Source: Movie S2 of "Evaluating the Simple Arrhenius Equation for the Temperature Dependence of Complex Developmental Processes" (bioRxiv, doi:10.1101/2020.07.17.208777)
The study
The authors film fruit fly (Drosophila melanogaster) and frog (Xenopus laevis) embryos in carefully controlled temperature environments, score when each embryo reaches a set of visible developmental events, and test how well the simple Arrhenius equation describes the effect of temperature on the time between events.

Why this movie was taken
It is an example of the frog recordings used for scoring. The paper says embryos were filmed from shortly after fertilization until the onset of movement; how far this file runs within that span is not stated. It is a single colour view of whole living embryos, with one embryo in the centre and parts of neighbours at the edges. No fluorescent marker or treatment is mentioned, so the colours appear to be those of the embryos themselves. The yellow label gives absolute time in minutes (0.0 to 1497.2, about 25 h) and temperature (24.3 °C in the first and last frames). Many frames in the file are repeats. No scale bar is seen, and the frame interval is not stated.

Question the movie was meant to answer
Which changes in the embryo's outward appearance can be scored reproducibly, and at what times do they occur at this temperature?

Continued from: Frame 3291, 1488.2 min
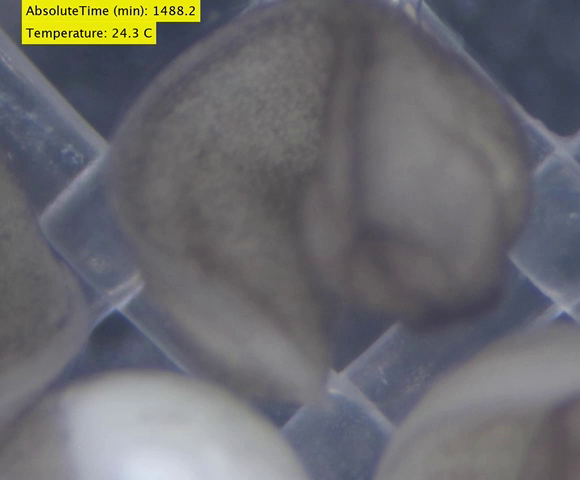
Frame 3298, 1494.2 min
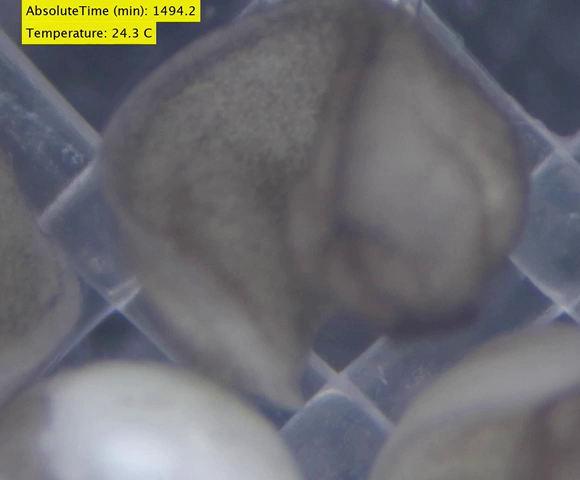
The central embryo keeps turning and is then abruptly displaced within its mesh well, along with its neighbours. From 1488.2 to 1491.2 min it is not still: head and trunk rotate by about 3–4°, in step with the slow turn already under way, while the neighbours hardly move. By 1494.2 min the rotation has continued by another 5–7°, and the head, trunk and tail have also jumped toward one side, the tail tip by about a fifteenth of the embryo's length. The head–tail gap changes little, so this is whole-body displacement rather than growth or a sustained bend.

All three neighbours jump toward the same side in the same 3 min, including the pale, apparently abnormal one, while the mesh stays put. Fluid flow or a disturbance of the dish therefore explains the jump better than muscle. The steady rotation beneath it needs another source, probably epidermal cilia. A twitch could have been added, but it should move one part of a body against another and leave neighbours alone, as at 1375 min. Abrupt displacement alone is thus a poor score for muscle activity.

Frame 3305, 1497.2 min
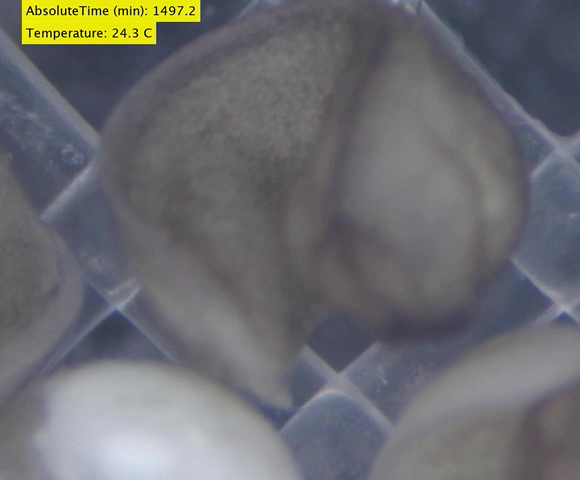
The tailbud turns a little further as a nearly rigid body in this last 3 min. The upper part of the neural seam and its lower end shift in opposite directions, tilting the seam by about 4–5°. The cement gland and tail tip swing the same way, by roughly a fortieth of the embryo's length. The gap between head and tail hardly changes, so no sustained axial bend or measurable growth is seen.

The jump shared by all the embryos does not recur on that scale, whereas the rotation continues at about the rate it had before the jump. This separates two causes: a one-off displacement, best explained by fluid or dish movement, and a persistent turn, probably driven by epidermal cilia. Surface features in the lower-left and lower-right neighbours also slide slightly while their outlines stay nearly fixed, which suggests rolling in place; the abnormal neighbour may retain some ciliated epidermis, but residual fluid motion is also possible. Twitches in the developing myotomes may contribute, yet no limb of the body moves against another here. The recording therefore ends with a mobile tailbud, its turning not yet traced to a proven source.

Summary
The frog embryo first divides a stored egg, then reshapes the resulting cell sheets into a body. A deep first furrow splits it at 0 min, and the third to tenth cleavages are scored at 30.2, 54.7, 78.2, 100.7, 123.7, 145.2, 167.7 and 191.7 min. The 21.5–24.5 min cycle fits a maternal Cdk1–cyclin B oscillator. By 240 min individual cells are too small to follow. Animal ectoderm then spreads by about 15% while the outline grows 2%, fastest near 445–490 min, so epiboly is visible. Gastrulation is scored from 537.2 to 797.7 min, with internalization hidden. Dark neural folds appear at the margin as the embryo turns, and meet in a midline seam between 924.7 and 975.2 min, probably through apical constriction and convergent extension. The round body narrows by a quarter within about 25 min after 1137 min, probably as archenteron fluid escapes; the head stands out, and the trunk curls and grows a tapered tail. At 1375.2 min a twitch bends the body and springs back. The embryo ends at 1497.2 min as a turning tailbud.

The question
The movie answers partly. Cleavage furrows are sharp and scored every cycle up to the tenth: the third appears within about 3 min, and neighbours furrow at nearly the same time. Neural closure at 975.2 min is also clear, because the gap visibly becomes one seam. Twitching at 1375.2 min is supported by a bend that reverses within about 2 min while neighbours and mesh stay still. Neurulation onset (924.7 min) is weaker, since the folds sharpened over about 40 min while turning into view. Gastrulation start and end (537.2 and 797.7 min) are weakest: outward spreading peaked well before the first score, and the drift did not stop at the second. One scored embryo at one temperature cannot establish reproducibility, nor test Arrhenius scaling.

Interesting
1. The lower-left neighbour exposes yolk from about 597 min and never shows a normal axis, although it cleaved normally and had a mostly pigmented surface at 534 min. The pale border moves several times faster than pigment marks ahead of it and overtakes them, so a rigid roll is excluded. Yolk sliding over the ectoderm (exogastrulation or rupture) or a recoiling ectodermal edge could do this. I am fairly sure it is abnormal, but unsure why. Side and vegetal views with labelled membranes would separate these.

2. The central embryo's epiboly is fastest before the scored start of gastrulation and nearly stalls around it. The spreading is measured; what the authors' cue was is uncertain. Viewing the blastopore from below while tracking the animal surface would relate the two.

3. The fast narrowing after 1137 min is probably archenteron collapse, known in *Xenopus* after about stage 20 [PMC10182286]. The blastopore is hidden, so turning could contribute. A dye in the archenteron would decide.

4. The central embryo turns from about 702 min, before cilia are expected, and again as a tailbud. Early turning may reflect cavities shifting its balance, and later turning probably cilia; a shared jump at 1491–1494 min is more likely fluid or dish movement. Blocking archenteron inflation, cilia or contraction while tracking surface marks would test this.

